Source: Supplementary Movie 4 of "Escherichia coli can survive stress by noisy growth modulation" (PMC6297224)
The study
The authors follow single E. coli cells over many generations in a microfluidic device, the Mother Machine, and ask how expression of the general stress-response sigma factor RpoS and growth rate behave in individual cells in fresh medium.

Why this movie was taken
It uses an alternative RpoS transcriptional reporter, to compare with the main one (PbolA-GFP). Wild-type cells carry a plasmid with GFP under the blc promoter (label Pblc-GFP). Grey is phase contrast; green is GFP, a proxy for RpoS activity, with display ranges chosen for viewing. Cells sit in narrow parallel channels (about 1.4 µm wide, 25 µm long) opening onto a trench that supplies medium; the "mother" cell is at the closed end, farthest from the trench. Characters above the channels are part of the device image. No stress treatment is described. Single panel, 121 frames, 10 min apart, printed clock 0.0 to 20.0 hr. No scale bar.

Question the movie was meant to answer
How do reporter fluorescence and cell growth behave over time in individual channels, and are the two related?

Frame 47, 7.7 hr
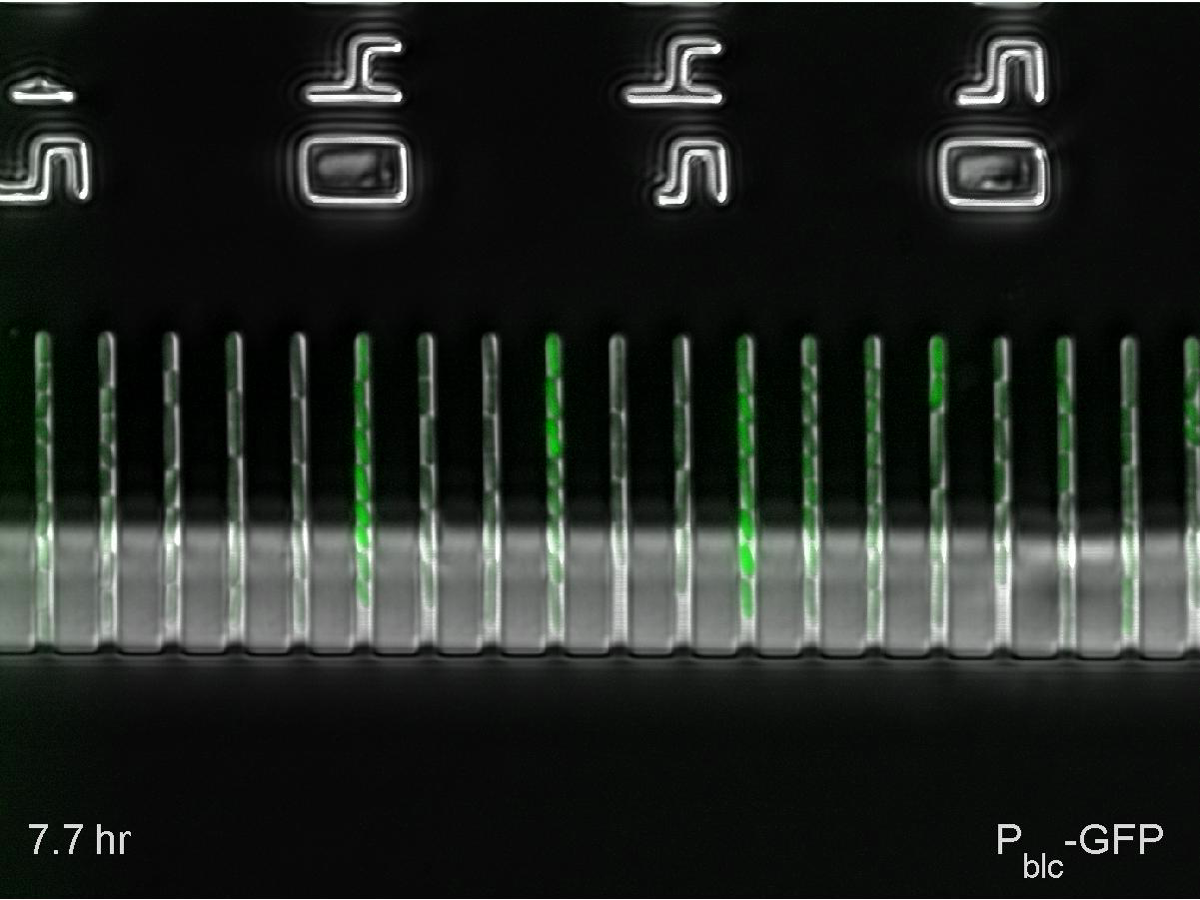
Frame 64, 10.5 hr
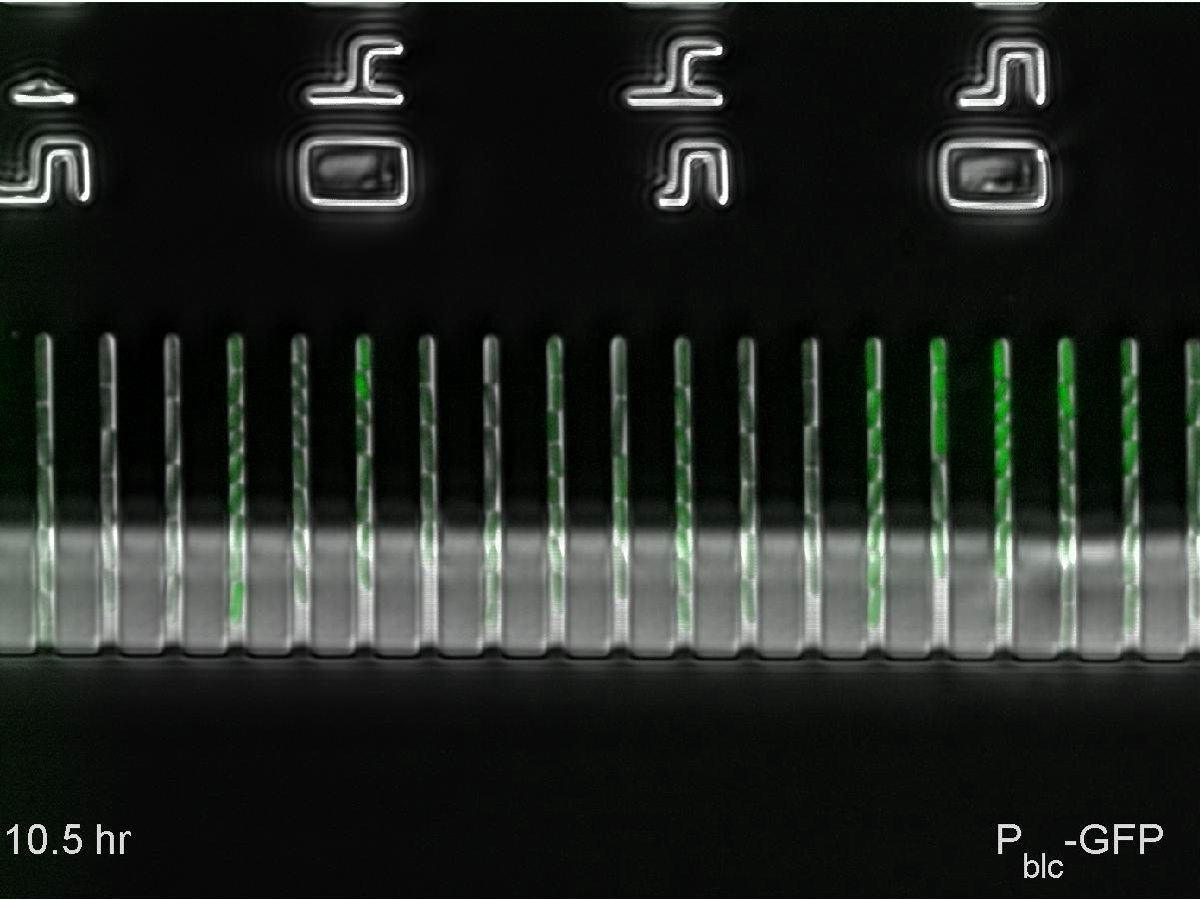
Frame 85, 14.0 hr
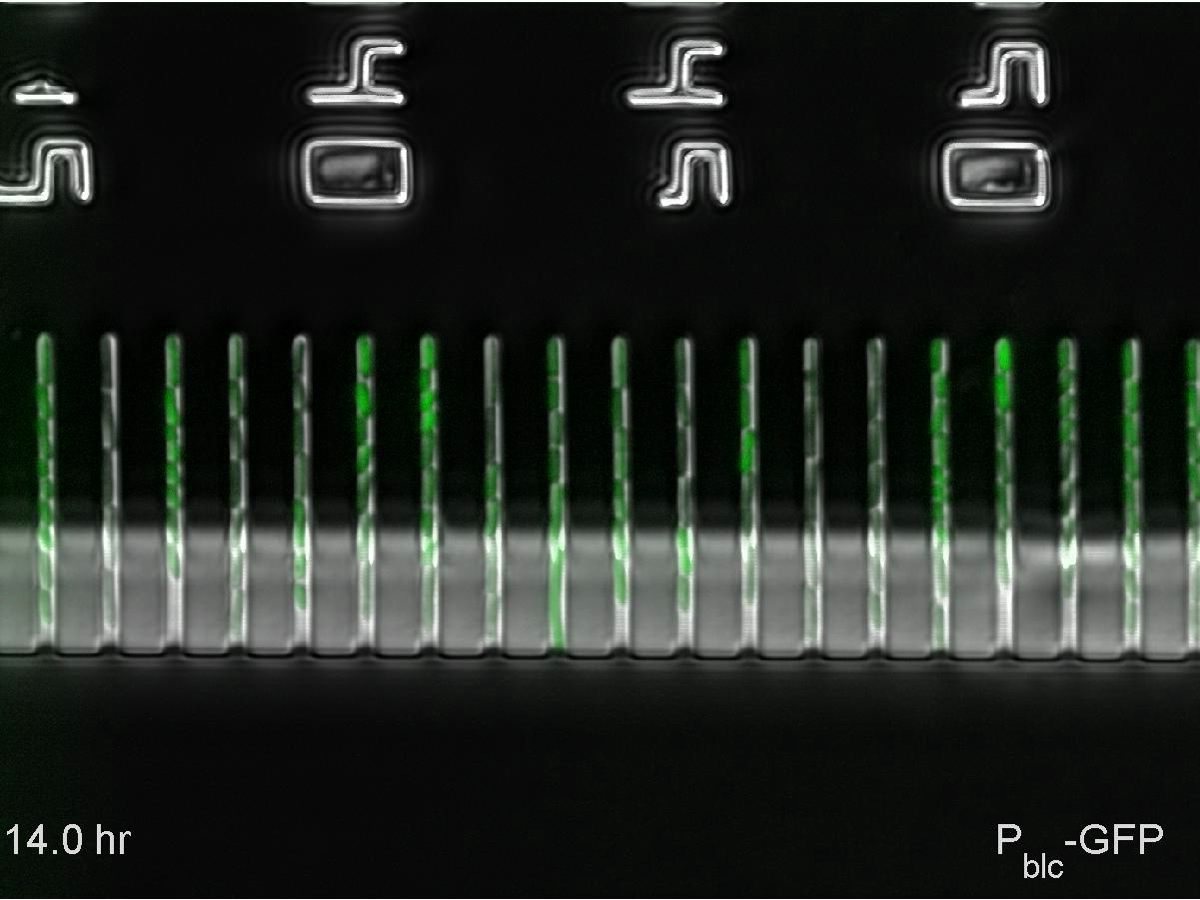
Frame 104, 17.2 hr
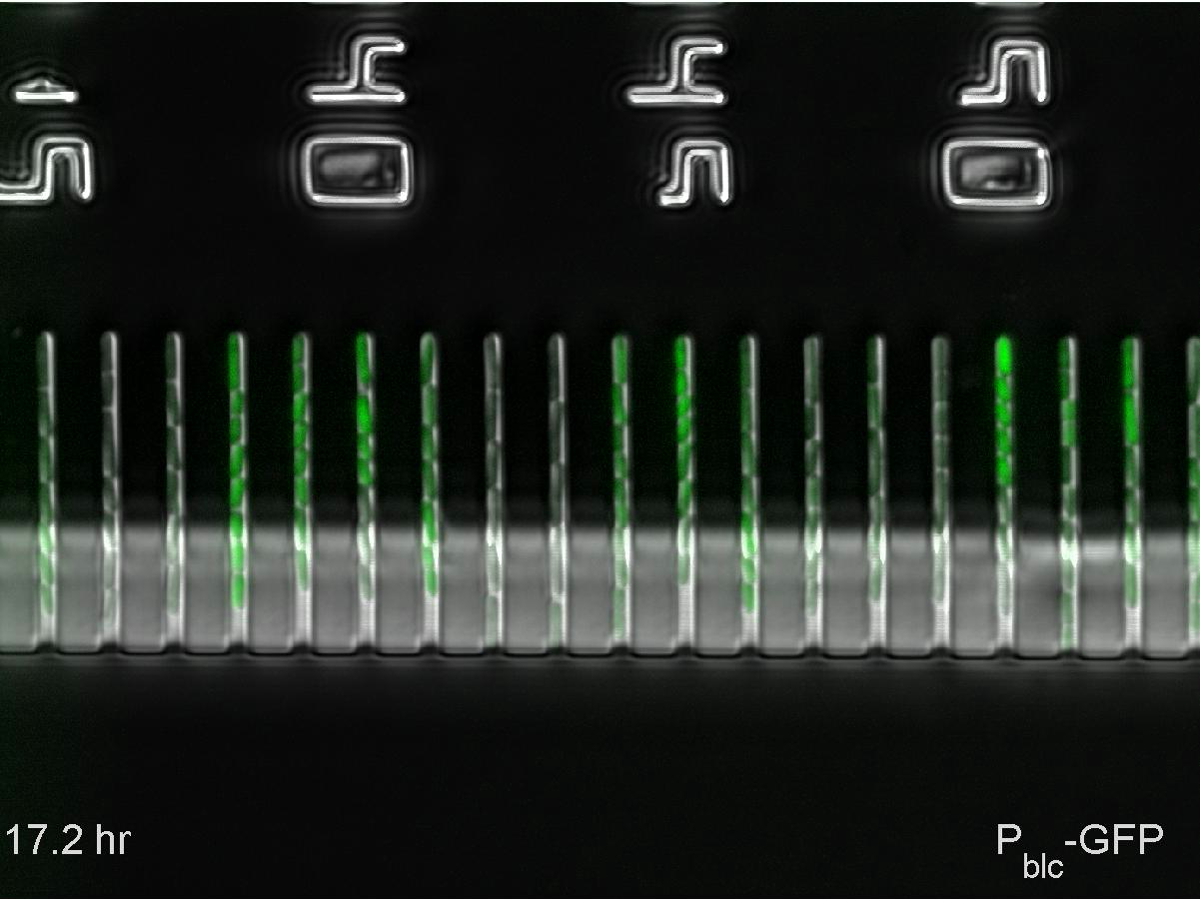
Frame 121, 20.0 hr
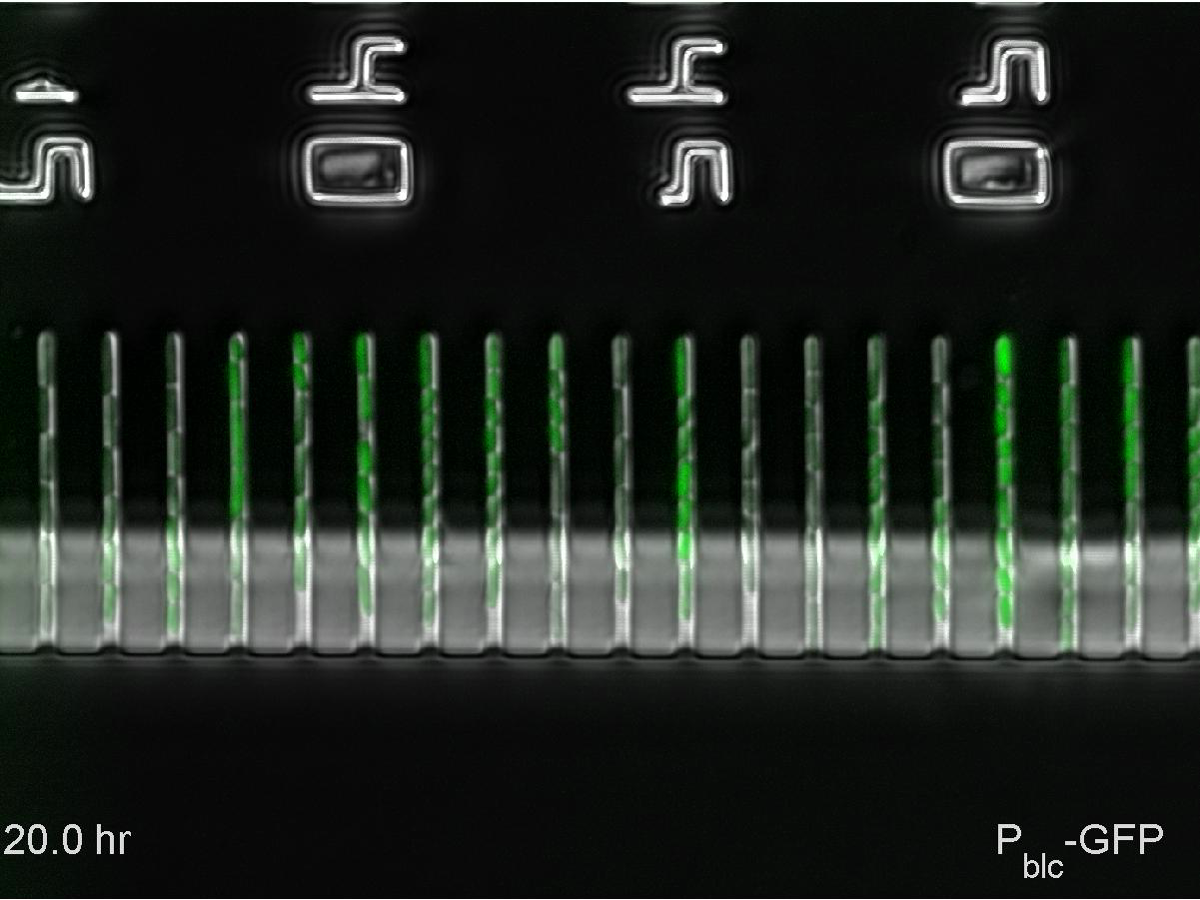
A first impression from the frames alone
A reporter-bright mother nearly stops growing for hours, and her late brightness no longer proves ongoing RpoS activity. Seen: after her last division near 12 hr the mother lengthens only slightly and hardly at all in the last four hours, while cells just below her keep growing and moving out. In the kymograph she brightens until about frame 88 and then looks flat. Inference: with almost no growth, a stable GFP is barely diluted, so flat brightness fits continued synthesis hidden by the display limit, stopped synthesis with retained GFP, or a dormant or dead but intact cell. This weakens the earlier reading that she must still be synthesising GFP. A growing RpoS-high state and a near-dormant state may be separate stages.

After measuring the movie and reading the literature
Bright, slow bacterium: its glow levels off late
One unstressed bacterium with a bright stress reporter grows several times slower than its bright neighbours but keeps lengthening, and its total fluorescence rises for about six hours after its last division and then levels off, so in the last one to two hours brightness alone does not show whether the reporter is still being made.

What could not be tested comes first. No raw fluorescence, no loss constant for this reporter and no frames after 20 hr exist here, so the movie cannot say whether this one mother's promoter switched off.

The mother under "50" is alive and very slow rather than arrested. After her last division at 12 hr she grows from 20 to 43 pixels by 20 hr, at 0.18 per hour at first and 0.042 over the last four hours; the green boundary gives 0.041. Bright cells just below grow at 0.23-0.35. "Hardly at all" overstates it.

Her brightness does not flatten at frame 88. Total green rises about 35-40% afterwards and levels only from about frame 109. The display limit is not the reason: 15 pixels in 6 of 49 frames reach 250.

By the paper's production formula without a loss term, her production falls from 688 to 436, 225 and 68; a second tracker gives 693, 378, 206 and 105. The bright neighbour below stays near 406. The two trackers disagree on the last 1.3 hours, 2 [-73 to 77] against 98 [5-159], so a complete stop is not established. With the paper's loss constant of 0.1, at least a third of the early rate would remain. One field reference is flat, another falls 3.9% per hour, which could hide a small rise.

Other mothers give a mixed answer. Among three slow ones picked by eye in this movie, x=363 also shows production near zero while slow and then recovers both; x=937 does not. In the PpoxB movie one non-growing mother keeps nearly constant green; in the PbolA movie one mother at 0.08-0.09 per hour keeps accumulating, though partly clipped late. Slow growth therefore does not imply silence, and a silent stage need not be terminal.

The source paper already reports slow, RpoS-high pulses, separates level from activity, shows them with a chromosomal reporter, and suggests persisters as an extreme. Stable GFP kept by non-growing E. coli is known. Pblc appears in its plots only as bulk distributions. What remains is one unusually slow cell, with a lead that production can wane before growth returns. It needs raw fluorescence and a measured bleaching rate.

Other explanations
(a) Synthesis continues at a reduced rate, balanced by bleaching or degradation near p=0.1/h. For: the paper's constant; second tracker positive, 98 [5-159]. Against: only 2% per hour net loss in the arrested PpoxB cell, though that cell may be making GFP. About 0.5 as the account of the last 1-2 h; compatible with the main explanation.
(b) Synthesis stopped and GFP retained. For: first tracker 2 [-73 to 77]; nine crop choices give -0.011 to 0.015 of mean level per hour (same lengths as the first tracker). Against: second tracker; she still elongates. About 0.2 for the last 1-2 h.
(c) Rise hidden by the display ceiling: 15 pixels in 6 of 49 frames. About 0.03.
(d) Dead but intact: elongation continues by two boundaries. About 0.02.
(e) Lamp or focus drift: other channels flat and the neighbour unchanged, but the left-edge glow falls 3.9%/h, which if it were illumination would hide a small rise. About 0.1.
(f) Old-pole damage, sickness or low translation capacity rather than RpoS dynamics: not testable here. About 0.2, may overlap with the main explanation.

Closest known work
Nearest: PMC6297224 (source, opened). Same: slow, RpoS-high mothers over many hours, and a production rate separated from brightness. Left as new: a growth rate about four to five times below its plotted example (0.04 against about 0.2/h), and net reporter production falling to about 10-15% of its early value while growth stays low, in one cell.
PMC2377270 (opened): non-growing E. coli keep a constant amount of stable GFPmut2, unchanged under chloramphenicol. Same: retained GFP does not prove synthesis. Differs: flow cytometry, induced GFP, no RpoS promoter.
PMC11963536 (opened): MG1655 in mother machines, no spontaneous growth arrest in stable exponential phase; old-pole daughters more prone to arrest near stationary phase. Differs: aging and persistence, not the RpoS reporter.
PMC4873973 (opened): counts SprE, which controls RpoS degradation; not this phenomenon.
PMC1557402 (not opened): dim, low-translation persisters; a lead only.

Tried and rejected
First crop missed the closed end. First automatic septum tracker failed on Pblc x=363, PpoxB x=772 and PbolA x=846 (discarded). The second failed on PbolA x=78 and PpoxB x=322 (f74-88); x=78 and x=772 were re-read from the green trough, x=322 is not relied on. For the focal cell the two trackers agree on the steady fall but not on f113-121, so 'production reaches zero' was withdrawn. Saturation and death were tested as causes and found unlikely; lamp drift is unlikely but the left-edge glow does fall. Slow mothers were chosen by eye from kymographs of 18 channels per movie, so counts are not frequencies. Searches found no paper showing this decoupling; they cover only titles and abstracts of open papers.

